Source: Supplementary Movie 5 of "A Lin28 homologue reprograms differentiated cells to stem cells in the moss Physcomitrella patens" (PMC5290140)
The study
The authors ask whether the cold-shock domain protein PpCSP1 has a role when differentiated moss leaf cells turn into stem cells. A leaf is cut from a gametophore (the leafy shoot) and cultured without added hormones; some of its cells can then become chloronema apical stem cells, recognised by tip growth (the cell protrudes).

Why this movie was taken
It shows an excised leaf of line nPpCSP1-Citrine-nosT #136, in which the fluorescent protein Citrine is fused to PpCSP1 at its own locus, and a nos terminator plus a selection cassette separate the coding region from the gene's native 3′-UTR. It is to be compared with a line that keeps the native 3′-UTR. Left panel: bright field (BF). Right panel: PpCSP1-Citrine fluorescence in grey, brighter meaning more signal. Wide-field microscopy, ×10 objective, one image every 20 min; printed clock 00:00:00 to 72:00:00 (hours after cutting). Scale bar 50 µm.

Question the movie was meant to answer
In this line, where and when does the PpCSP1-Citrine signal change after cutting, if at all, and which cells, if any, protrude?

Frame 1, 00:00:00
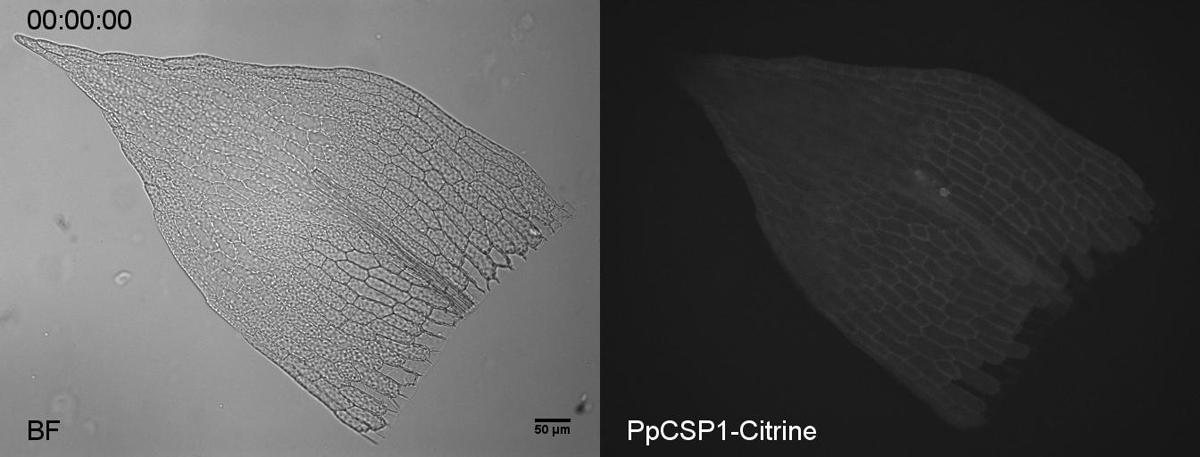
The excised moss leaf is a blade one cell thick, with a thicker midrib of narrow, elongated cells running from the tip to the cut base. Its cells are differentiated for photosynthesis and would normally stay non-dividing. In Physcomitrella, wounding alone can return some of them, typically those bordering the cut, to the cell cycle and make them chloronema apical stem cells, with no added hormone.

PpCSP1 belongs to the cold-shock domain proteins, which bind nucleic acids and often influence RNA stability or translation. Because Citrine is fused at the native locus, its signal reports how much fusion protein accumulates. The nos terminator removes the native 3′-UTR from the transcript, so comparison with the other line tests whether that sequence restrains PpCSP1 before or after wounding.

At time zero the leaf is still in its differentiated state. Signal is weak throughout the blade, slightly stronger along cell borders, where thin cytoplasm pressed against the wall, or wall autofluorescence, could produce it. Cells at the cut are no brighter than those inside. Two small bright spots beside the midrib are of uncertain origin. The ragged edge mixes opened cells, left as wall remnants, with surviving cells whose rounded ends were exposed by the cut; these are not tip growth.

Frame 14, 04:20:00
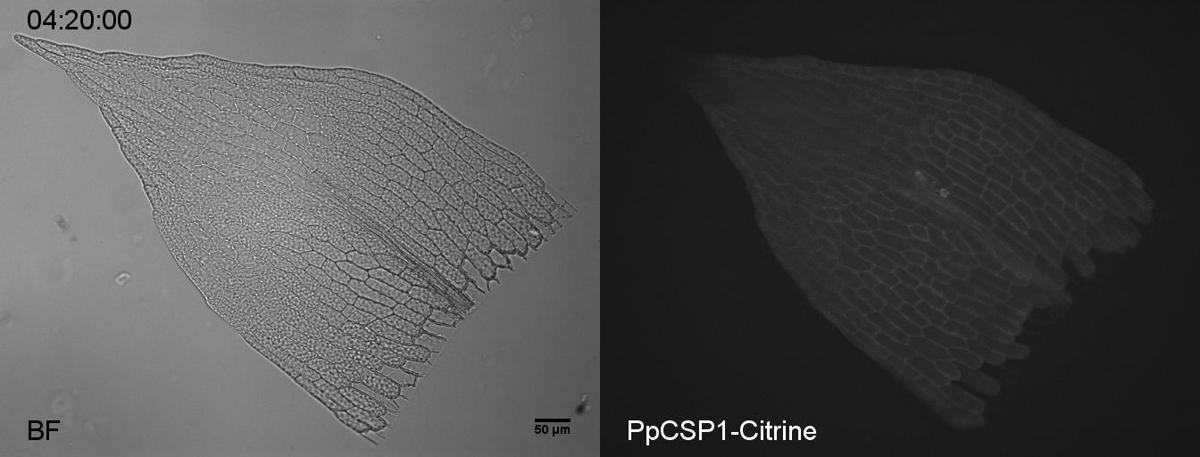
The leaf remains in its differentiated state, and over these four hours the wound triggers no visible local rise in PpCSP1-Citrine. Cells bordering the cut stay as dim as those deeper in the blade, and none protrudes; their exposed ends keep the shapes left by the cut. Cell outlines look slightly clearer across much of the blade, but this is not concentrated at the wound, so a small shift in focus or leaf flatness explains it as well as a little more fusion protein would.

The quiet period does not mean the cells are inactive. In other work on cut Physcomitrella leaves, wound-responsive transcripts change within hours, whereas tip growth takes a day or more. Edge cells are therefore probably already changing gene expression in ways this reporter does not show; Citrine must also be translated, mature and accumulate before it is detectable. The absence of an early increase thus does not yet rule out PpCSP1 induction.

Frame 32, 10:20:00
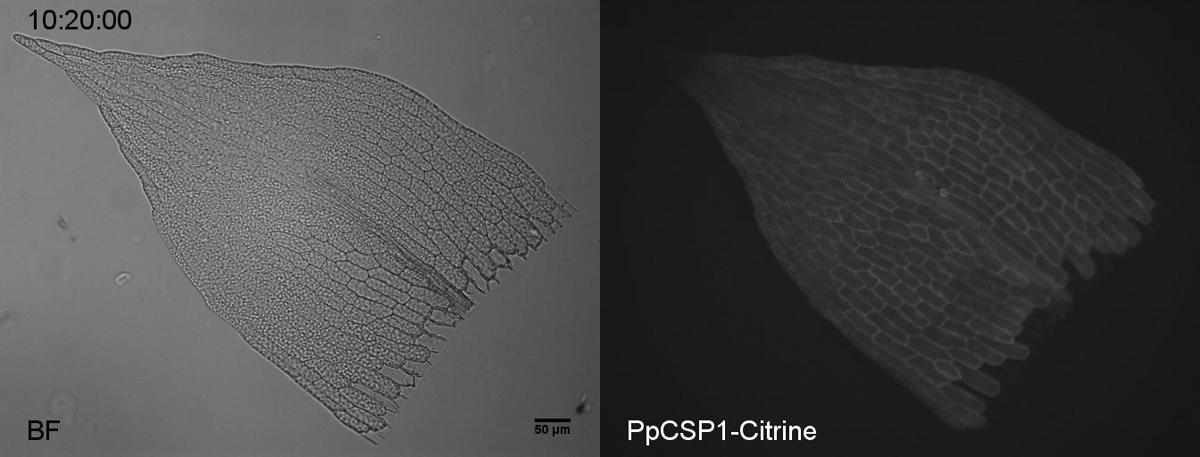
The blade cells are probably accumulating PpCSP1-Citrine slowly and broadly, rather than only at the wound. Their outlines brighten gradually over these six hours on both sides of the midrib, including in many cells several rows from the cut. Some cells at the cut brighten too, but do not yet stand apart; a small group at the margin partway to the tip gains most, while the extreme tip and the midrib change little. The two spots beside the midrib do not brighten in step, which argues against a simple increase in illumination. The steady trend also makes focus alone a weak explanation, although flattening of the leaf or rising wall autofluorescence could contribute.

A peripheral signal fits a cytoplasmic protein confined to the thin layer between vacuole and wall. In the companion movie of a line that keeps the native 3′-UTR, interior cells show a similar small rise over the same hours, so this early, leaf-wide change probably reflects excision or culture rather than loss of that sequence. In that leaf, however, the cut cells already lead. No cell protrudes here, so tip growth has not begun.

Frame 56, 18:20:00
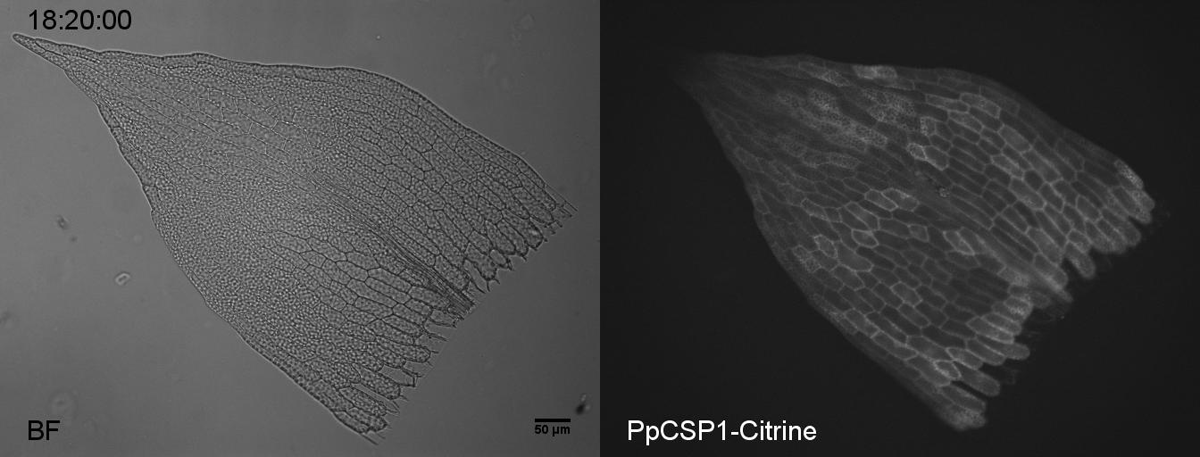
The leaf's cells now diverge individually in PpCSP1-Citrine. From about 13 to 14 h, many cells bordering the cut brighten and by 18 h stand apart, most clearly beside the midrib and at the outer corner. Scattered cells far from the wound, singly or in small groups beside the midrib, in the blade and toward the tip, rise over the same hours. A patch only a few rows behind bright edge cells stays dim, so accumulation does not simply grade away from the cut.

Such differences between neighbours make focus or illumination an inadequate explanation. In the brightest cells the signal forms a mesh around dark, chloroplast-sized gaps, which supports cytoplasmic fusion protein over wall autofluorescence.

In the companion leaf that keeps the native 3′-UTR, the strong rise by 18 h is confined to cells facing the cut, while the interior stays flat. Wounding therefore probably raises PpCSP1 at the edge in both lines, and loss of the native 3′-UTR probably lets interior cells accumulate it too, though only one leaf of each line is compared. No cell protrudes, so the rise precedes any tip growth and does not yet identify future stem cells.

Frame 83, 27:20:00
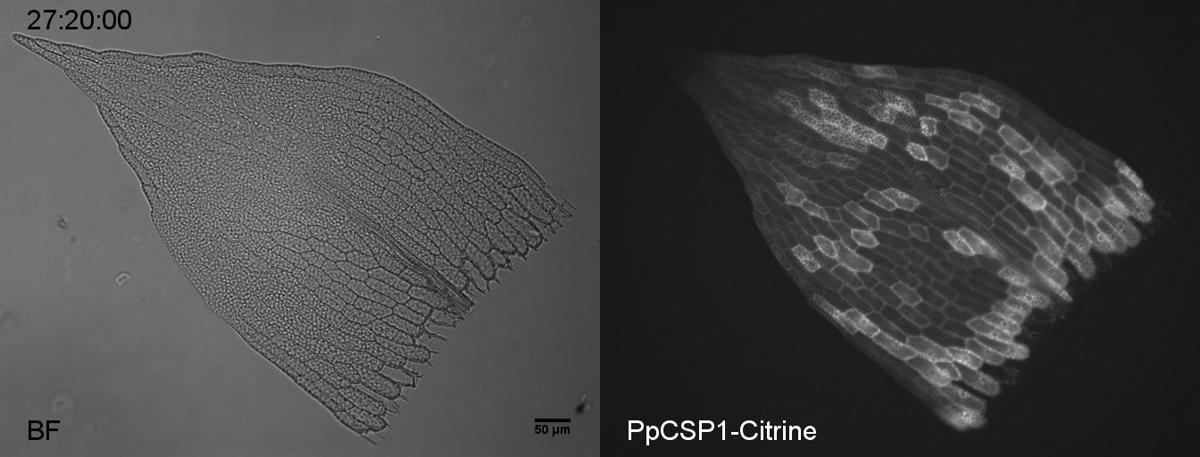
The leaf's cells are sorting into high and low PpCSP1-Citrine states: most cells already ahead at 18 h keep accumulating protein, while many neighbours stay at the background level. The rise is gradual. It is strong along much of the cut and in cells several rows behind it on one side of the midrib, but also in isolated interior cells and a cluster toward the tip. The patch behind the edge stays dim, and a marginal cell toward the tip that was bright early has not kept pace, so an early rise does not guarantee continued accumulation.

Sharp boundaries between neighbours suggest cell-by-cell control of synthesis or turnover. The companion leaf with the native 3′-UTR has no such scattered bright interior cells at this stage, so loss of that sequence probably makes interior cells more permissive, but it does not explain why only some of them respond.

From about 24 h, some bright cells show a small ring of signal, probably cytoplasm around the nucleus. No cell visibly protrudes or divides, so high PpCSP1 still precedes any visible stem-cell behaviour.

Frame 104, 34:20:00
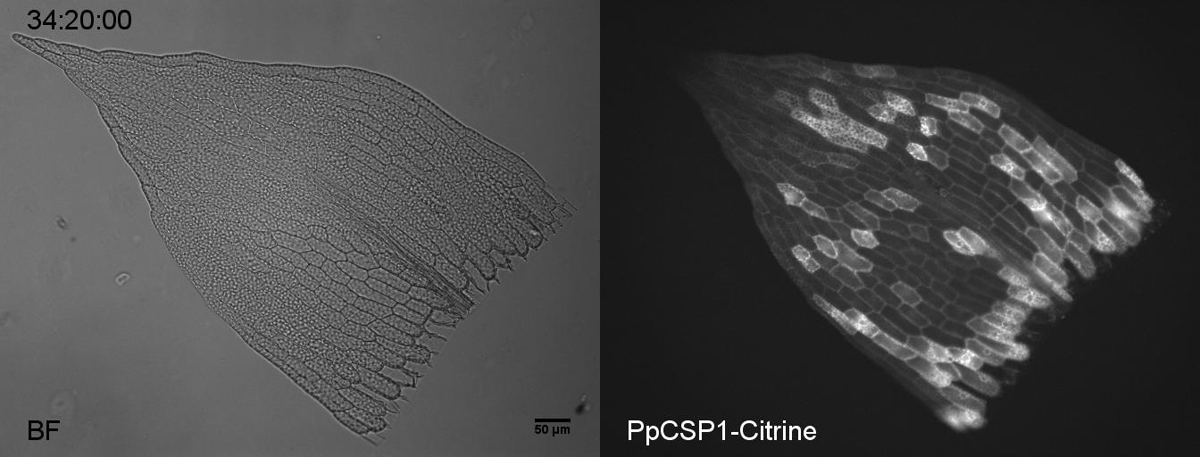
The leaf's first cells are probably beginning to protrude and divide. At one corner, a bright cell exposed at the bottom of a notch between two edge cells sends a blurred extension of its PpCSP1-Citrine into the notch from about 32 h, advancing roughly 10 µm by 34:20. At about 33:00 its signal gathers for some 40 minutes into a compact cloud and disperses again. Such brief enrichment marks cytokinesis in a companion movie of the line with the native 3′-UTR, so this cell is probably dividing as it starts to grow out; I see no wall.

A few rows behind the cut, another cell collects signal at its cut-facing end from about 29-30 h. From about 33 h a bright streak crosses onto the next cell, off-centre and leaving that cell's own outline visible. This looks more like an outgrowth climbing over the neighbour than the neighbour switching on.

Meanwhile the cells keep sorting. Many at the cut, and a subset of interior cells including some toward the tip, gain signal, while others in the mid-blade, and a few near the cut, fade slightly, so accumulation is reversible; bleaching alone would not spare their neighbours. Rings, probably perinuclear cytoplasm, are clearer in bright cells, as expected if the cytoplasm grows denser during reactivation.

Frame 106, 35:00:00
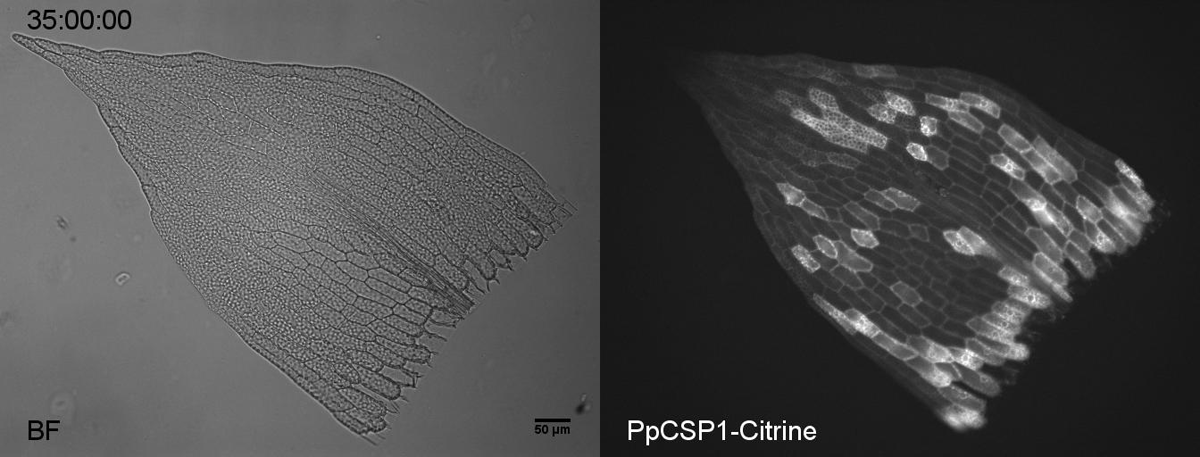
The leaf holds its pattern over these 40 minutes. The same wound-edge and interior cells remain rich in PpCSP1-Citrine, and the dim patch behind the cut stays dim. Small differences in sharpness come with a slight focus shift in the blade, so I do not read them as gain or loss of protein.

This stability fits total fusion protein changing over hours in most cells, a slow balance of synthesis and turnover. The compact cloud seen in the notch cell at 33:00 shows that protein already present can nevertheless gather and disperse within an hour, so slow levels do not mean a static protein.

Both probable outgrowths persist. The blurred extension in the notch advances only about 2 µm, and the streak over the neighbour of the cell behind the cut changes as little. That is what growth at a few µm per hour would give in so short a time, so the interval neither confirms nor weakens tip growth. Other cells at the cut keep their exposed ends.

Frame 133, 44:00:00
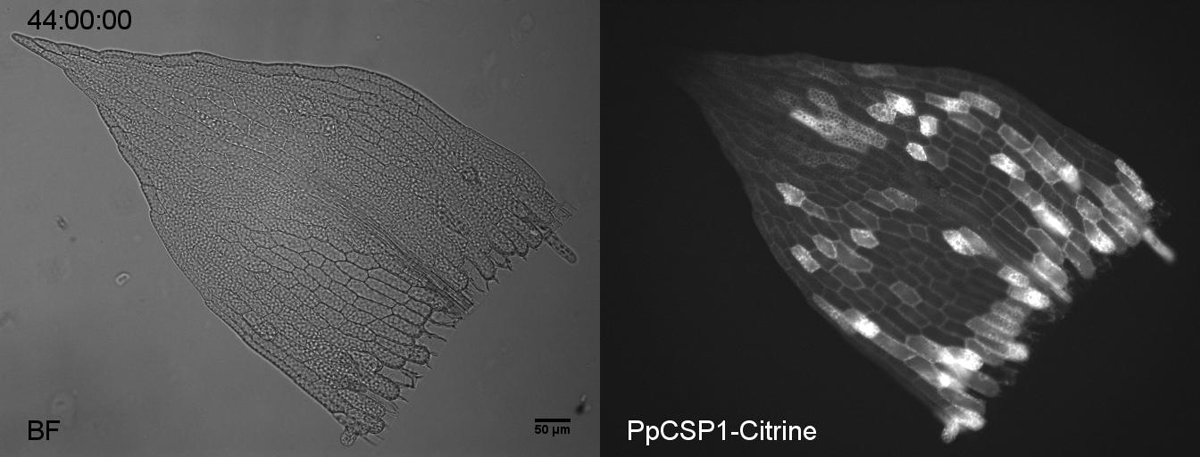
The notch cell has switched to tip growth and is becoming a chloronema apical stem cell. Its extension passes the cut edge at about 37-38 h and lengthens as a slender filament roughly 45 µm further by 44 h, about 7 µm per hour. Steady elongation at an advancing tip separates this from passive swelling; in other tip-growing moss cells, actin directs wall-building vesicles there. At the opposite corner a second cell pushes past the leaf margin from about 39 h and is some 15 µm longer by 44 h, at 3-4 µm per hour.

Conversion is not limited to exposed cells. The cell a few rows behind the cut lengthens over its neighbour, and another near it forms a dome in bright field at about 39 h whose blurred tip then points toward the cut.

Converting cells also divide, most probably. Both of these cells, the pioneer's base and two cells near the opposite corner show brief compact clouds of PpCSP1-Citrine between 37 and 43 h. In one of them the perinuclear ring disappears as the cloud forms, as expected at mitosis; the new walls are out of focus.

High PpCSP1 thus precedes protrusion, yet many equally bright cells remain flat, so abundance alone does not trigger tip growth. The dim patch remains dim.

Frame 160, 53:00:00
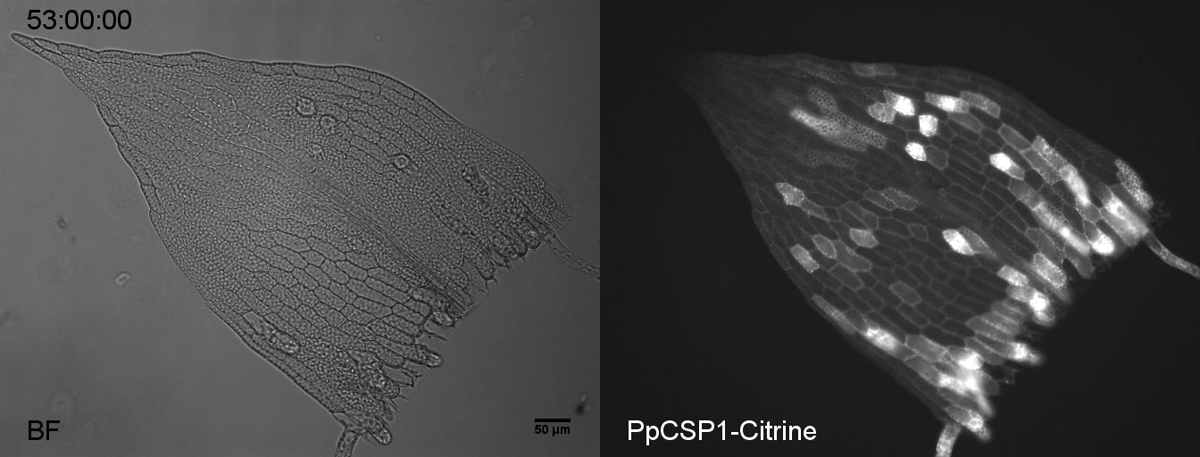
Tip growth is spreading to many cells rich in PpCSP1-Citrine. The pioneer filament keeps elongating at about 6 µm per hour and leaves the field after about 50 h. At about 51:20 the dark nuclear disc inside it vanishes as signal condenses beside it, and a ringed nucleus is seen behind that place afterwards, so it is very probably dividing as a moss apical cell does. The outgrowth at the opposite corner also becomes a filament. Edge cells next to the midrib and further along the cut push out rounded tips from about 48-49 h.

Cells behind the cut also join: on both sides of the midrib, bright cells send blurred, lengthening protrusions over their neighbours toward the cut, so they grow out of the blade's plane. Farther inside, several bright cells toward the tip become round domes in bright field, probably early protrusions; their out-of-focus thickness, and saturation of the display, make their signal hard to rank.

Some bright cells stay flat, as does the dim patch, suggesting that PpCSP1 accumulation marks competence but other factors time outgrowth. In the companion leaf with the native 3′-UTR, by this time only cells at the cut are bright or protruding, so loss of that sequence probably permits the interior conversions here; whether the extra PpCSP1 itself causes them is not shown.

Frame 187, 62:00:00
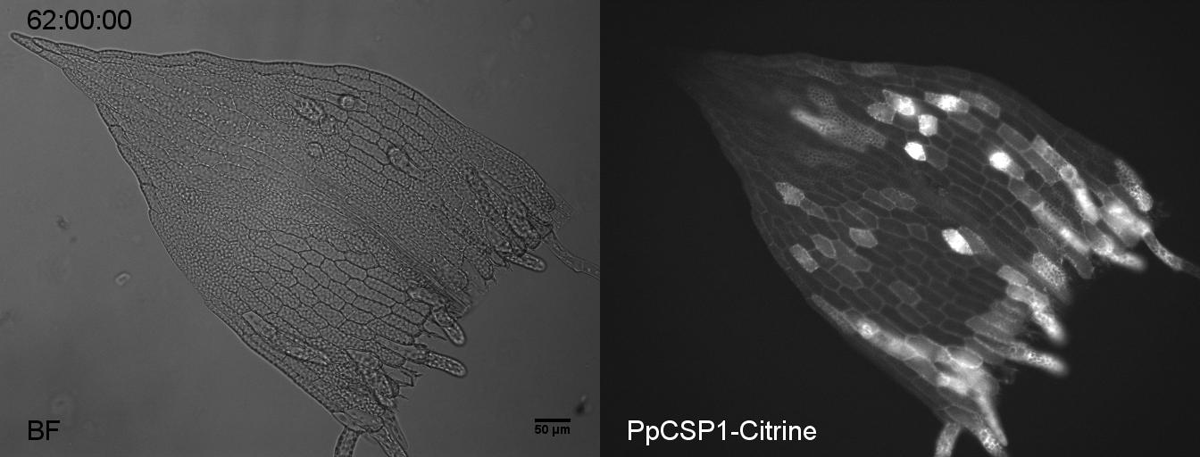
The converted cells are now building filaments by tip growth and division. Edge cells beside the midrib and on both halves of the cut turn their rounded tips into blunt cylinders, each gaining roughly 30-40 µm, about 4 µm per hour and slower than the pioneer. At least four outgrowths, three at the cut and one behind it, show a brief compact cloud of PpCSP1-Citrine between 54:40 and 57:00. In the filament at the corner opposite the pioneer, a nuclear ring disappears as the cloud forms and a sharp boundary then crosses the filament, dim behind and bright ahead, which is a new wall. In an edge filament near the midrib the cloud at 57:00 is followed by a dim basal part with its own ring and a bright outgrowth, so an unequal division explains the difference better than cytoplasm flow alone. A cross-wall is also visible at the pioneer's base and another farther along it by about 60 h, and beside that one the filament begins to bulge at about 62 h.

Interior conversion is firmer: of the domes toward the tip, one lengthens toward the leaf base and another toward the leaf tip, and a further dome appears at about 56 h. A neighbouring dome stays small, and the brightest isolated mid-blade cell shows no outgrowth. Several weaker mid-blade cells fade without protruding, and the dim patch stays inactive. High PpCSP1 accompanies conversion without fixing its timing.

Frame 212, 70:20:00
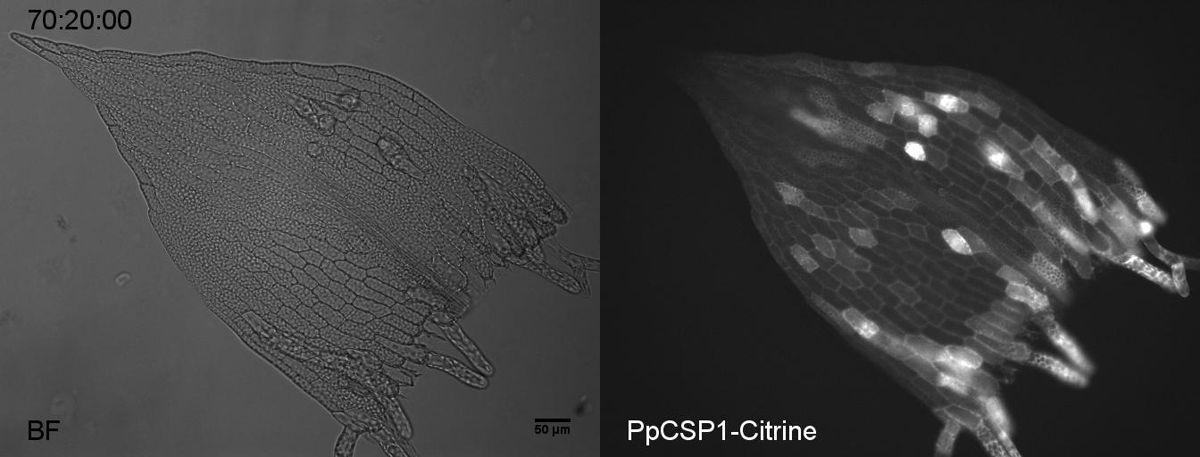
The converted cells are now extending and dividing as chloronema-like filaments, with few new leaf cells recruited. Beside the midrib, one edge filament gains roughly 60 µm (about 7 µm per hour, near the pioneer's rate), while its neighbour stays near 4. The faster one keeps PpCSP1-Citrine high in its distal part as a dim stretch appears behind; I see no division there in these hours, so cytoplasm following the tip is the likelier reason.

Elsewhere division is visible. At the corner opposite the pioneer, a compact cloud at 63:00 narrows into a bright line across a filament that lasts to about 66 h, as a forming cross-wall would. Another edge filament flashes at 66:00. The pioneer's lateral bulge, present since about 62 h, grows into a side branch next to a cross-wall, so it comes from a subapical cell; a cloud at its base at 67:20 is followed by a boundary that probably cuts it off.

A compact bright spot appears at the pioneer's base at about 64 h with a rounded lobe in bright field, probably another outgrowth. The edge cell at that corner also starts to elongate, clearing its old end by about 66 h.

Toward the leaf tip, interior protrusions lengthen modestly in opposite directions while parent cells dim, perhaps as cytoplasm moves out. The small dome, the flat bright mid-blade cell and the dim patch are unchanged: high PpCSP1 still does not guarantee outgrowth.

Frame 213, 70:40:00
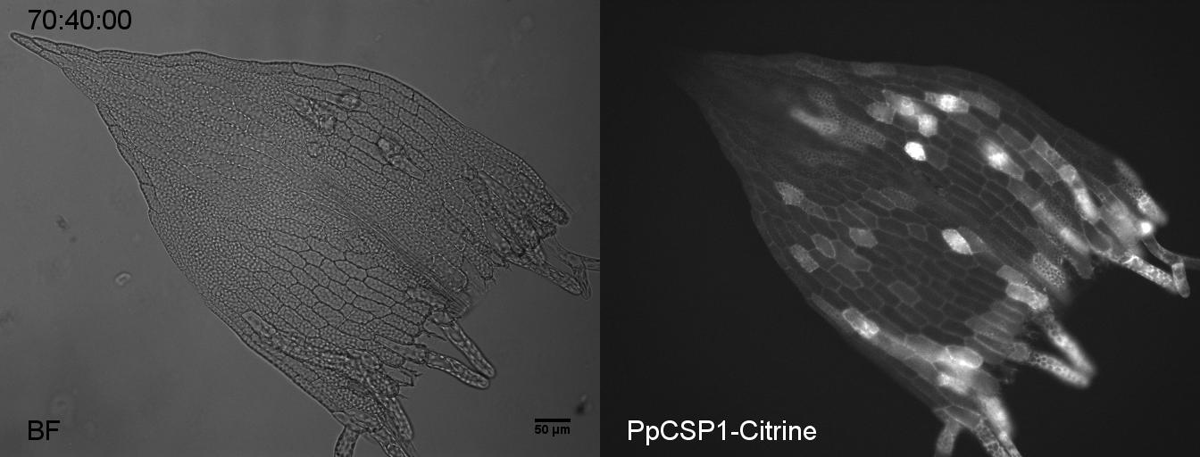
The leaf holds its state over these 20 minutes: no further cell visibly protrudes, and the pattern of cells rich or poor in PpCSP1-Citrine is the same. The filaments are probably still growing, but at 4-7 µm per hour a tip would advance only about 1.5-2.5 µm, too little to measure reliably here, so their apparent stillness is not a pause.

Along the blade margin away from the cut, cell outlines and chloroplasts sharpen together across many cells without a matching change in PpCSP1-Citrine, which a slight focus shift explains better than new walls or moving chloroplasts. These cells keep the chloroplast-packed, flat form of differentiated leaf cells.

The bright but flat mid-blade cell and the stalled small dome also persist. That fits protein levels set by slow synthesis and turnover, and leaves open whether such cells are delayed or will never grow out.

